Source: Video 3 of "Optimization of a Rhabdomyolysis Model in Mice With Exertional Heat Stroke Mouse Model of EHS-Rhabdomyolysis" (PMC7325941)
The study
The authors set up a heat stroke model in young adult male wild-type C57BL/6J mice and examine muscle and kidney injury. Four groups are compared: exertional heat stroke (EHS, forced running at 39.5°C, 65% humidity), classical heat stroke (CHS, same heat without running), sham heat exercise (SHE) and sham heat rest (SHR).

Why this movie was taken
It is one of four intravital 2-photon movies, one per group, of exposed calf muscle in an anaesthetised mouse, with imaging stated as 6 h after heat stroke onset. Green is Fluo-4 AM, injected into the tail vein, which brightens when intracellular calcium is high; red is rhodamine B-dextran, labelling blood vessels. The file does not name its group; the order listed in the paper (SHR, SHE, CHS, EHS) suggests CHS, but this is unsure. Single panel; printed clock runs from 0 to about 10 min 43 s, about 5.4 s per frame if evenly spaced. Scale bar 10 µm.

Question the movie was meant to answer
What is the calcium signal in the skeletal muscle of this group, and does it change during the recording?

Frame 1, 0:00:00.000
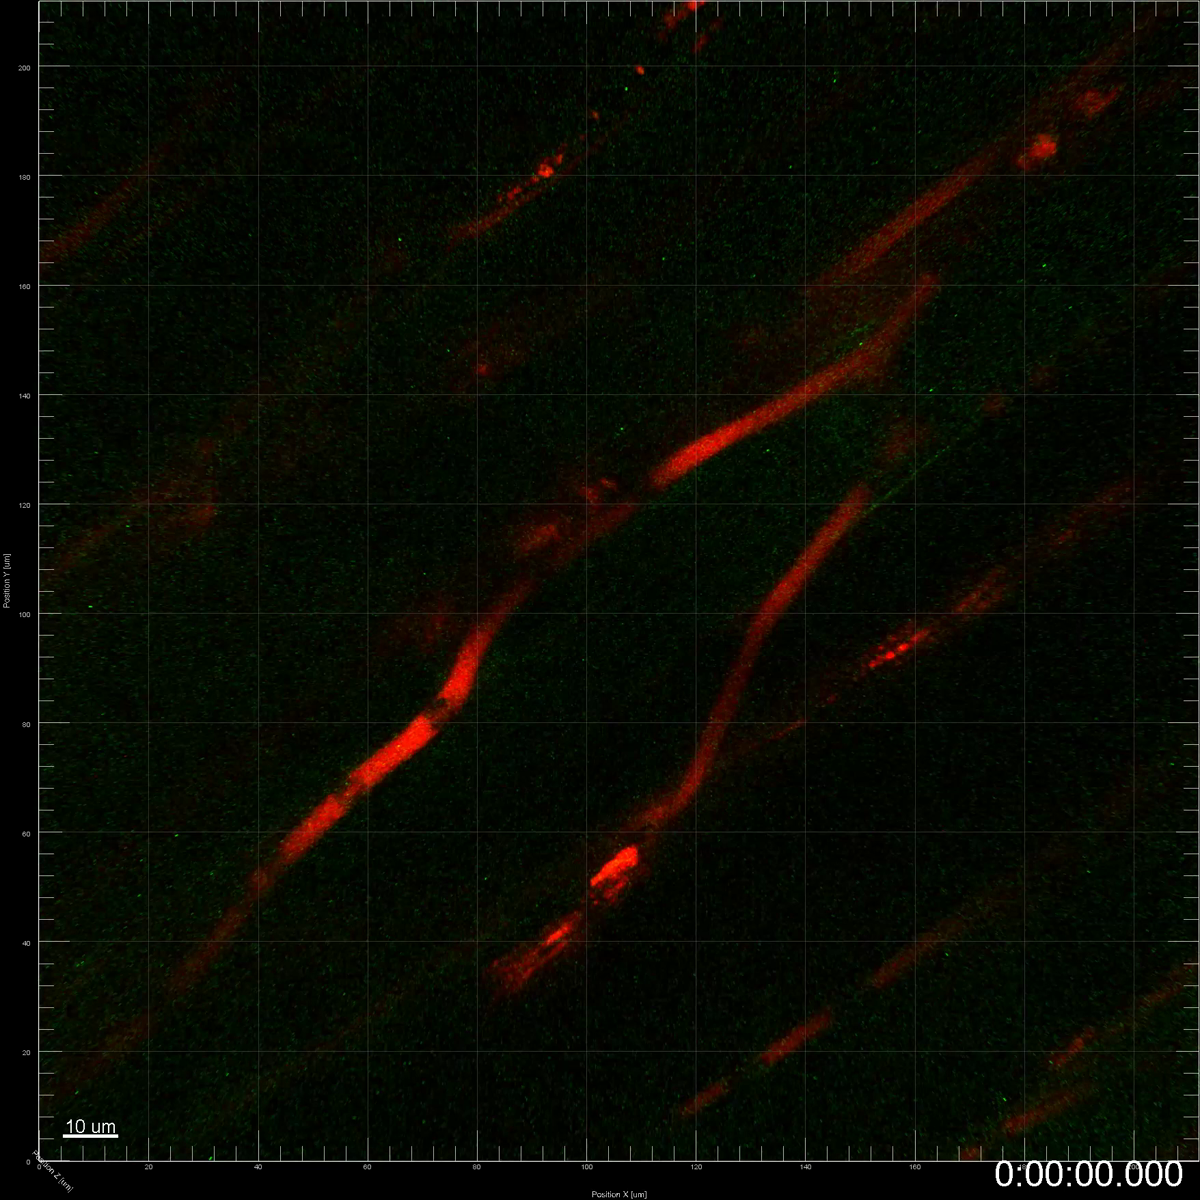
Skeletal muscle fibres, each a long multinucleate cell, fill this calf muscle, and capillaries run between them to deliver oxygen and carry away heat and waste. At rest, a fibre keeps cytosolic calcium near 100 nM by pumping it into the sarcoplasmic reticulum. Excitation opens ryanodine receptors, calcium floods out to drive contraction, and SERCA pumps it back. In animals with leak-prone receptors, heat makes these channels leak (PMC8277899), and ATP shortage can slow the pumps; sustained high calcium then activates proteases and injures the fibre, a route to rhabdomyolysis. Fluo-4 tests whether that has happened about 6 h after onset in this animal, probably from the classical heat stroke group.

The fibres start with a faint, speckled Fluo-4 signal, but not all alike: near the capillary fork, one fibre is about twice as bright as the neighbour beyond its sharp, line-like border. That step could mean higher calcium, better dye loading or only a difference in depth. Overall the dimness fits low resting calcium, but uneven delivery of intravenously injected dye could also leave fibres dim. Rhodamine-dextran fills capillaries roughly 5 µm wide, aligned with the fibre axis, so plasma reaches this bed. Dark gaps between bright plasma segments are probably blood cells excluding dextran, while longer fades may be vessels leaving the focal plane. Bright granules along some vessels may be dextran taken up by cells or trapped plasma; one frame cannot show whether blood is flowing.

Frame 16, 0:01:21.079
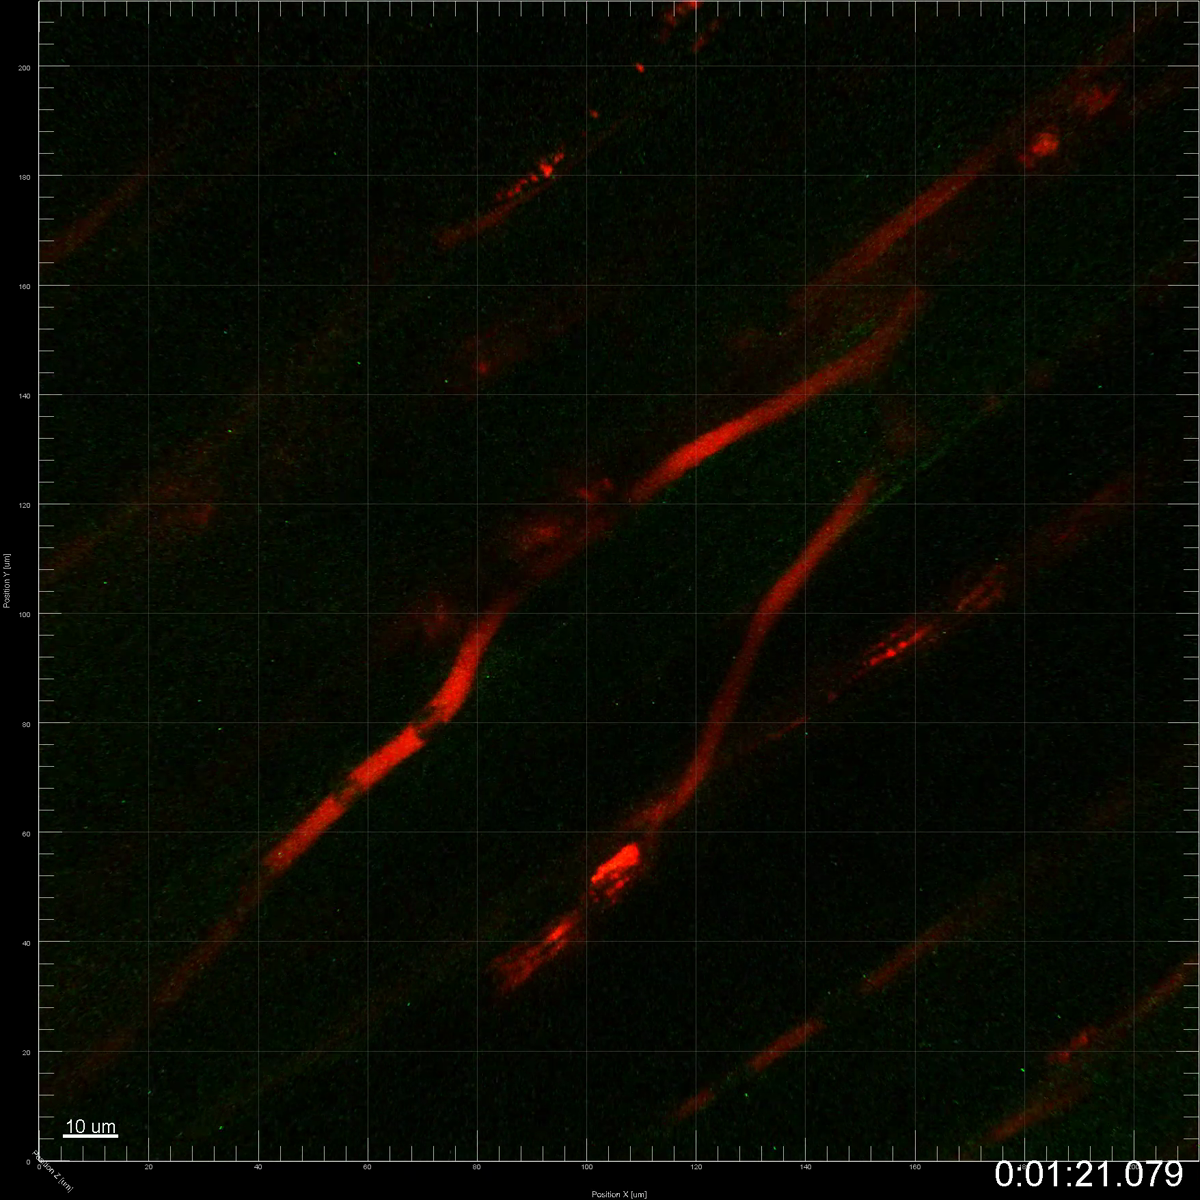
The fibres hold their calcium low over these 81 seconds. Fluo-4 stays faint and speckled, varying no more than it flickers from moment to moment, and no fibre shows a wave, twitch-like flash or steady rise. The muscle is therefore neither visibly contracting nor losing calcium control, provided enough dye reached the fibres.

Blood in the central capillary is close to stalled but not still. Its dextran-free gaps keep sharp edges, yet most of its plasma boundaries creep up to 3–5 µm away from the fork while the granules hold their places, so blood rather than tissue is moving. Usual muscle capillary flow covers this in a fraction of a second (about 240 µm/s in resting rat muscle, PMC8087980), so these are probably cells all but lodged in the lumen. Heat-injured endothelium or microclots could hold them, but so could compression of the exposed muscle or the normal pausing of resting capillaries. The smoothly filled neighbour is also near-stalled, its plasma end advancing only 2–3 µm. In the capillary near the lower edge, the plasma segments slide together by about 4 µm between 0:43 and 1:10.

Stasis is patchy: in a capillary just beyond that one, dextran brightens and fades up to twofold from frame to frame, as expected where red cells keep passing. The bright granules stay put, favouring dextran held in or on the vessel wall, or trapped in stagnant plasma.

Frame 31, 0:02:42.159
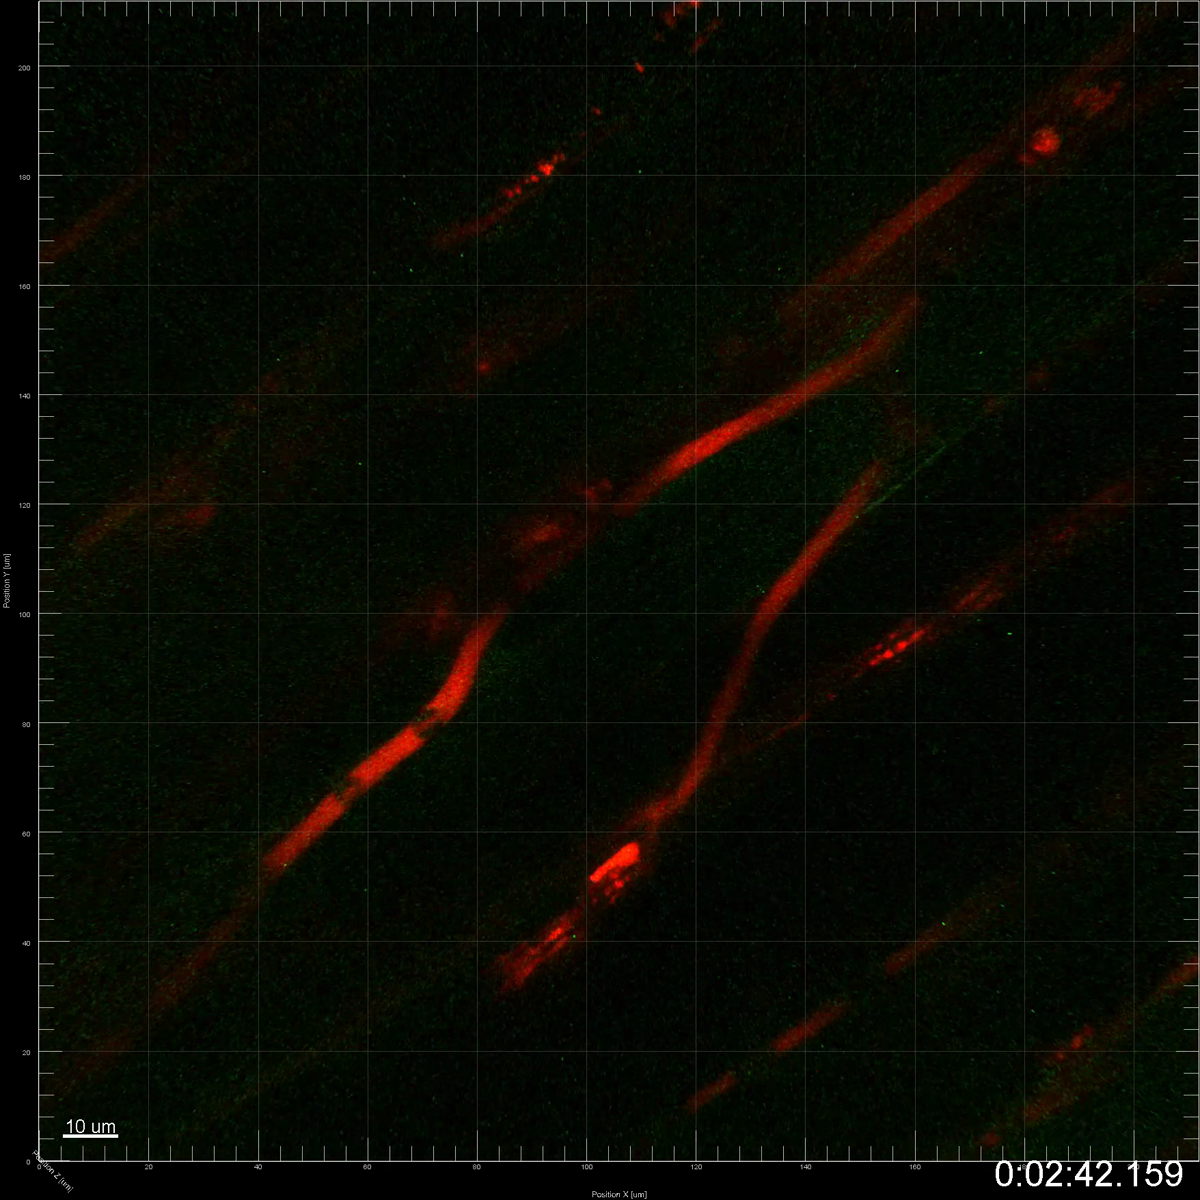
The fibres still keep their calcium low. Fluo-4 remains faint across them with no spreading wave, flash or lasting rise, so nearly three minutes pass without visible calcium release or a contraction. The fine line along one fibre's edge is marginally clearer, but it is too thin to be a whole-fibre calcium change and probably marks a fibre border or connective tissue shifting slightly in focus.

The central capillary still holds the same dextran-free gaps in the same places, which strengthens the case for stalled blood cells over a brief pause. In the capillary near the lower edge, the separate plasma segments reverse and move together by about 5–6 µm, undoing their earlier slide and going slightly beyond it, while the central gaps shift less than 1 µm. A blood column that drifts back and forth is probably following a very weak pressure difference that changes sign, not a steady flow. Granules beside it shift far less, so local tissue movement does not explain it. Low flow might also limit Fluo-4 delivery, so dim fibres alone cannot prove normal calcium.

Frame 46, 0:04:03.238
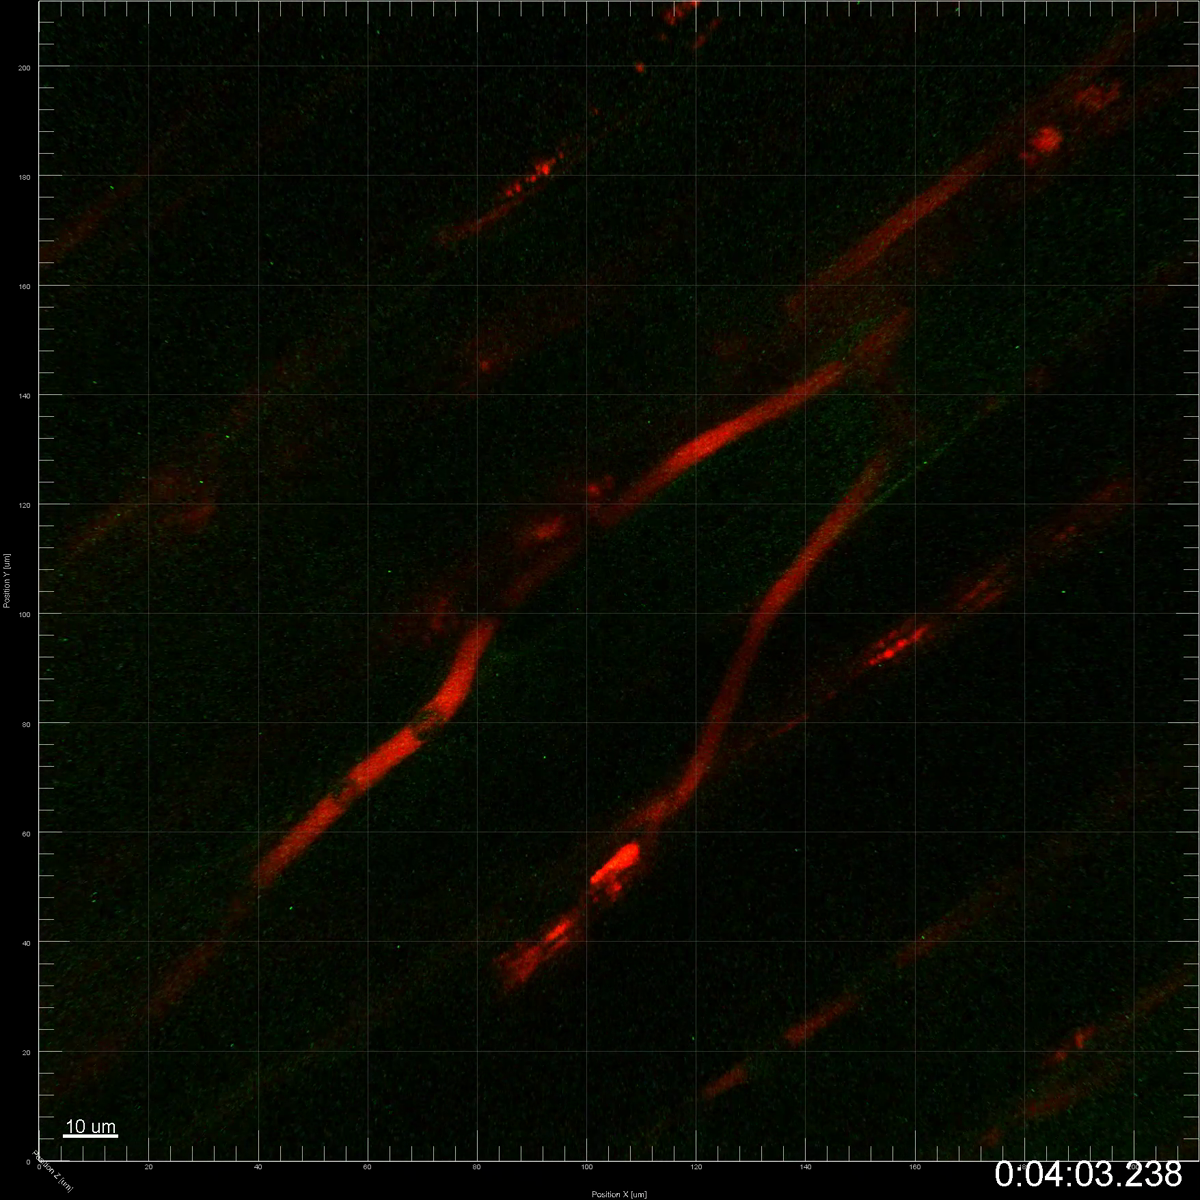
Blood in this bed is creeping rather than flowing. In the capillary near the lower edge, the plasma segments advance together by about another 2 µm, while the outer ends of plasma columns along the central vessel shift about 3–4 µm the opposite way, away from the fork. The granules and vessel walls stay put, so whole-tissue drift explains this poorly. The speed, a few hundredths of a micrometre per second, is thousands of times slower than usual capillary flow. The central gaps barely move but lose some sharpness, as if lodged cells are deforming or plasma is seeping past them.

Where the central vessel's upstream plasma column meets the fork, dextran fades partway through the interval and stays dim. Blood cells may have displaced plasma there, although a small local focus change is possible.

The fibres still show no calcium wave, flash or sustained Fluo-4 rise. Four minutes of near-stasis have therefore produced no visible calcium overload, but poor perfusion keeps dye loading uncertain.

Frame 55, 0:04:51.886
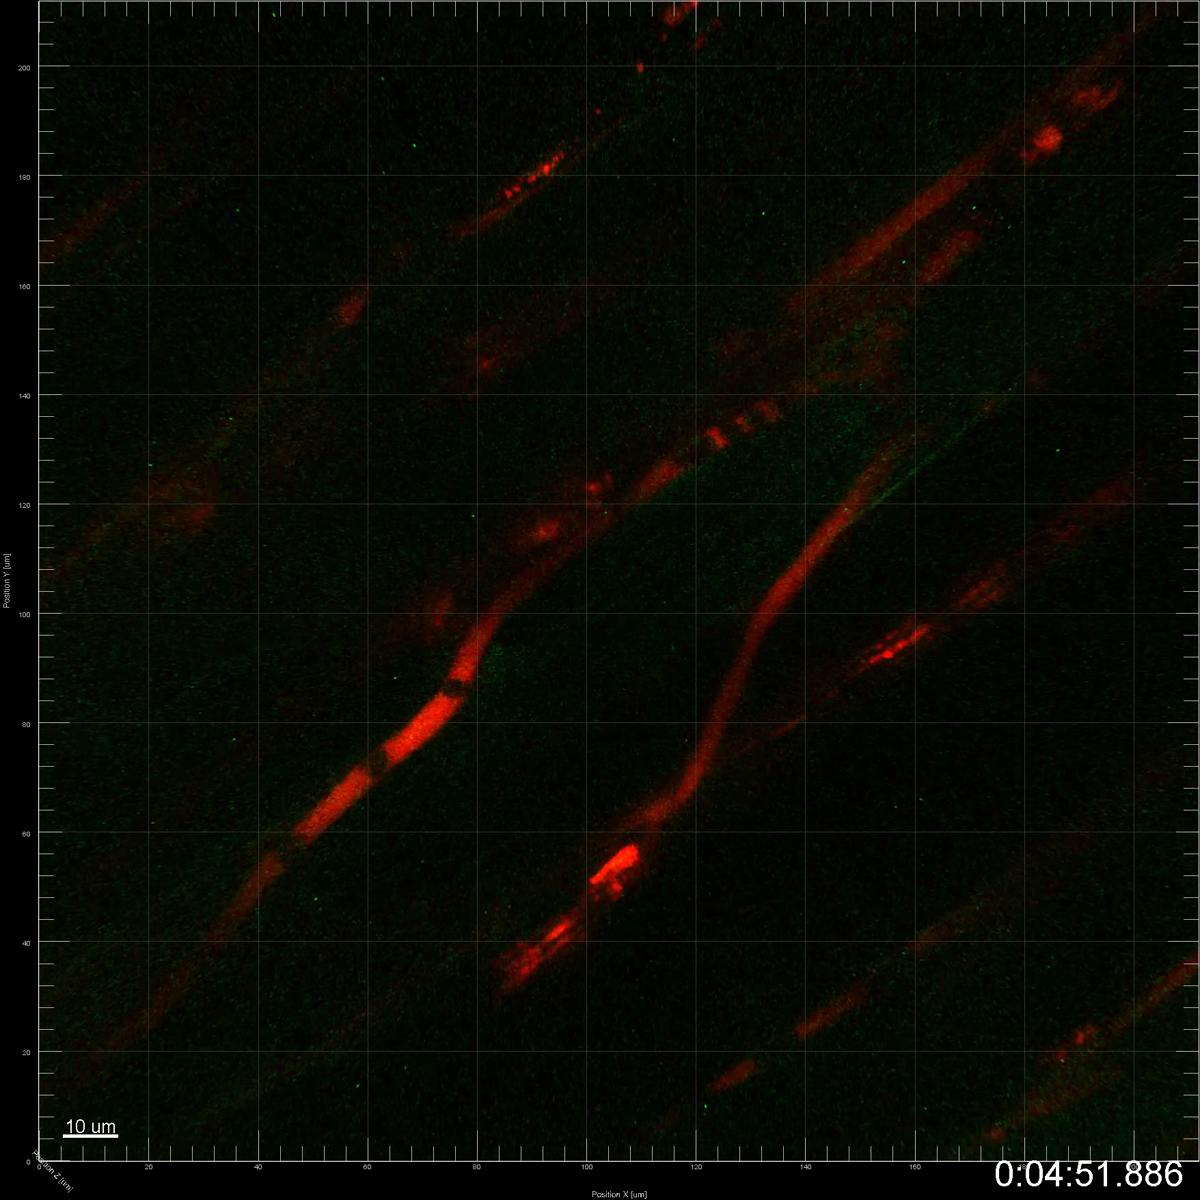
The central capillary's blood gathers speed and breaks out of nearly five minutes of near-stasis. It creeps only about 1 µm in the first 16 seconds, but by 4:41 its gaps and plasma ends have moved 5–11 µm away from the fork. In the next 5-second step the pattern slips about 8–13 µm the same way. In the last step, if the gaps are matched correctly, it moves some 18–20 µm, between 3 and 4 µm/s. The faint stretch beyond the bend fills with plasma, and toward the fork a train of closely spaced gaps, probably queued red cells, replaces the long plasma column. Granules and walls stay put, so this is movement of blood.

A smooth acceleration of the whole column fits a growing pressure difference, or resistance easing as lodged cells deform, better than one cell popping free. Plasma also appears in at least two other vessels, which favours a pressure change upstream or downstream. Whatever held the central cells was reversible, which weakens the case for a fixed clot.

The fibres show no Fluo-4 rise during the slip, so a muscle twitch is an unlikely cause, if dye loading is adequate.

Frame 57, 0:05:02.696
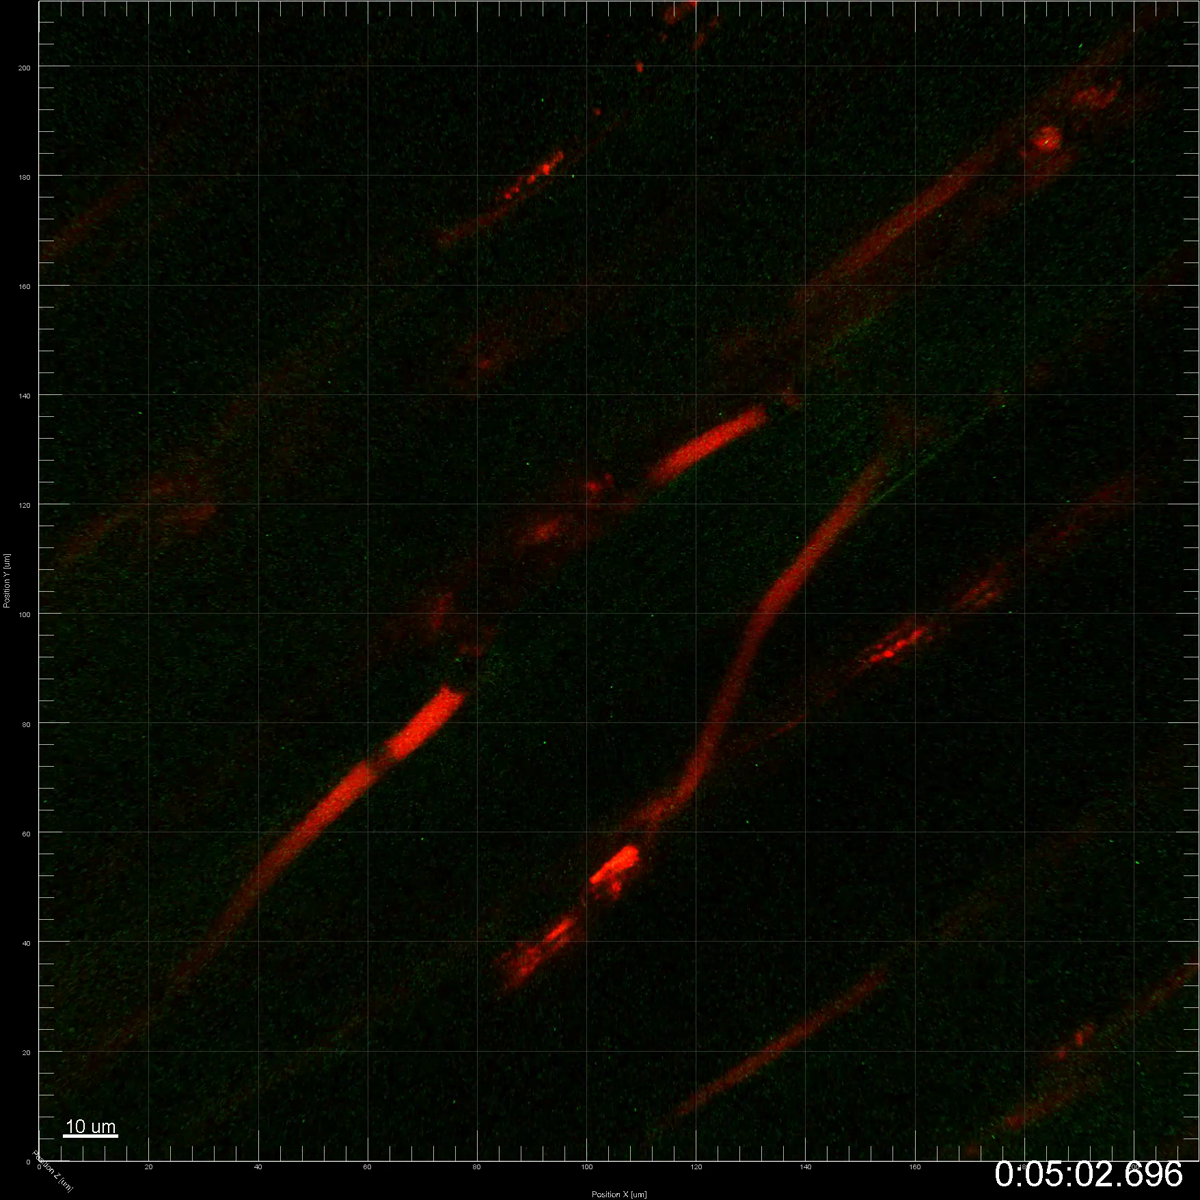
Capillary flow has partly resumed rather than slipping just once, because blood cells and plasma in the central vessel are rearranged again in each of two successive 5-second steps. During the second step, the plasma columns on both sides of the bend, together with a cell-sized gap, appear to move 12–17 µm away from the fork. If these are the same cells, that is about 3 µm/s, still far below usual capillary flow, although faster flow could replace them between frames. The direction continues that of the earlier creep; the displacement in the first step is ambiguous because too few gaps can be matched.

In the capillary near the lower edge, plasma replaces the blood cells that separated its segments, so recovery extends beyond one vessel. A shared pressure change or cleared obstruction probably restarted it, since the walls and granules stay put. The long dextran-poor stretch between the central bend and the fork probably holds packed blood cells.

The fibres show no Fluo-4 rise, so returning flow has no visible calcium effect yet.

